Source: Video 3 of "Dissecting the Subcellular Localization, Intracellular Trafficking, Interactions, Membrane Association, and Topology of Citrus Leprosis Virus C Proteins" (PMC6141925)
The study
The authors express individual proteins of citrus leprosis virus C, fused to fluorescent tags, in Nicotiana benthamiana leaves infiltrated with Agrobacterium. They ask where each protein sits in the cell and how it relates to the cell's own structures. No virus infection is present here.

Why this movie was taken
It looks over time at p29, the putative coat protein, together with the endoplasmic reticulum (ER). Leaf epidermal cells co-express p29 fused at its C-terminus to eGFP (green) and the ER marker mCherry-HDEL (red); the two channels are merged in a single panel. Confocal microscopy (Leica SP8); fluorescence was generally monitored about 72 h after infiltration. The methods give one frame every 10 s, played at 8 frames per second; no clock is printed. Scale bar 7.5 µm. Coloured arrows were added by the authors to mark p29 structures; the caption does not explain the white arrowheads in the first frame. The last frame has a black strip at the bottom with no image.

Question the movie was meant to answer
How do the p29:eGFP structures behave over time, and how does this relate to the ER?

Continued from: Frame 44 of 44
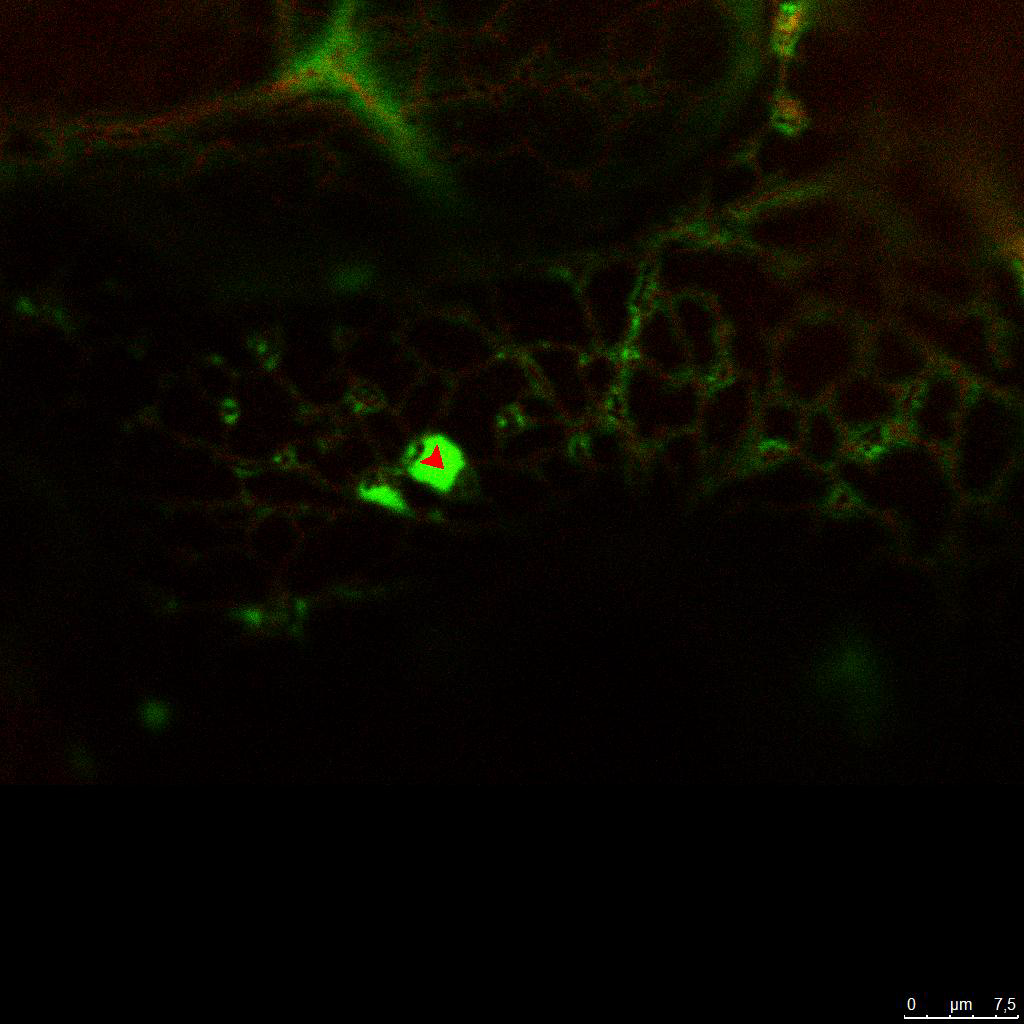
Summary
These leaf epidermal cells keep their cytoplasm in a thin layer around a large vacuole, where a continually remodelled ER shares space, in one cell, with discrete p29 bodies. p29 forms these bodies without infection or other viral proteins, and they are already present at 0 s. Two met by 30 s, pivoted while paired by 60 s, then left separately along an ER-lined strand, ending apart by 100 s. At 180–200 s the cell pulled a fragment off one body. At 200–240 s two large bodies joined and became compact, and the joined mass apparently received another by about 280 s. A further body arrived around 380 s but stayed distinct to 430 s. Transport was stop-and-go, reaching about 0.8 µm/s averaged over 10 s, while neighbours sometimes stayed parked. Opposing movements and strand-aligned stretching favour separate local tracks or local flows over bulk flow. In plant cells generally, actin and myosin XI drive such movement; neither is labelled here. The repeated ER-rich bridges across a vacuole belong to the neighbouring cell, across the wall; only the late far-side surge and branched strand show comparable streaming in the cell with the bodies.

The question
P29 bodies are mobile and deformable: they travel, pause, pair, separate and probably coalesce, mostly beside ER tubules, junctions and strands. The movie answers the behavioural part fairly clearly and the ER part only partly. Frames 1–14 show reversible contact, frames 19–21 fragmentation, and frames 21–25 and 27–32 the best evidence for joining, with the mass growing from about 6 to 8 and then nearly 10 µm²; frames 38–44 show contact without fusion. Frames 11, 19 and 27 show bodies along ER-marked strands. The mCherry channel inside bodies is as bright as on ER tubules but rises with p29, so spillover and real ER content cannot be told apart. For the related virus CiLV-C2, p29 is peripherally bound to membranes with both ends facing the cytosol (PMC7922530), which fits attachment to the ER surface. Yet inert protein bodies of similar size travel in N. benthamiana at organelle speeds of 0.6–1.5 µm/s, probably in local cytosol flow (PMC4591342). Membrane attachment, shared tracks, local flow and crowding therefore remain unseparated, and a single optical plane leaves some mergers open to overlap.

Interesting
First, the large mass shows a p29-poor pocket before and after joining (frames 17–26 and again from 32), and small p29 rings appear around dark centres (frame 44). The pocket is usually dim in the mCherry channel too, so p29 may coat or wrap a vesicle or lipid droplet rather than ER lumen. I am confident of the pocket, not its identity or that it is always the same one. Membrane and lipid dyes with correlative electron microscopy would test this.

Second, contact does not predict fusion, yet one joined mass later became nearly round within about 20 s. Bodies may be viscous condensates, or packed membrane clusters under tension. p29 inclusion bodies in other work take up the host translation factor eIF4A (PMC12334043), which would suit a condensate. Confidence is moderate. Photobleaching half a body, photoconverting one partner before contact, and fast three-dimensional imaging would distinguish mixing from adhesion.

Third, late ER polygons look richer in fine p29 than early ones (frame 44 against frame 1). Around the main bodies this is mostly fading of mCherry, since p29 on the tubules stays about level while the marker drops by more than half; on the far-side ER the p29 signal does rise, roughly 1.5-fold. p29 might exchange between bodies and the ER surface. Confidence is low, since focus also shifts. Ratio imaging in z-stacks and photoactivating p29 within one body would test it.

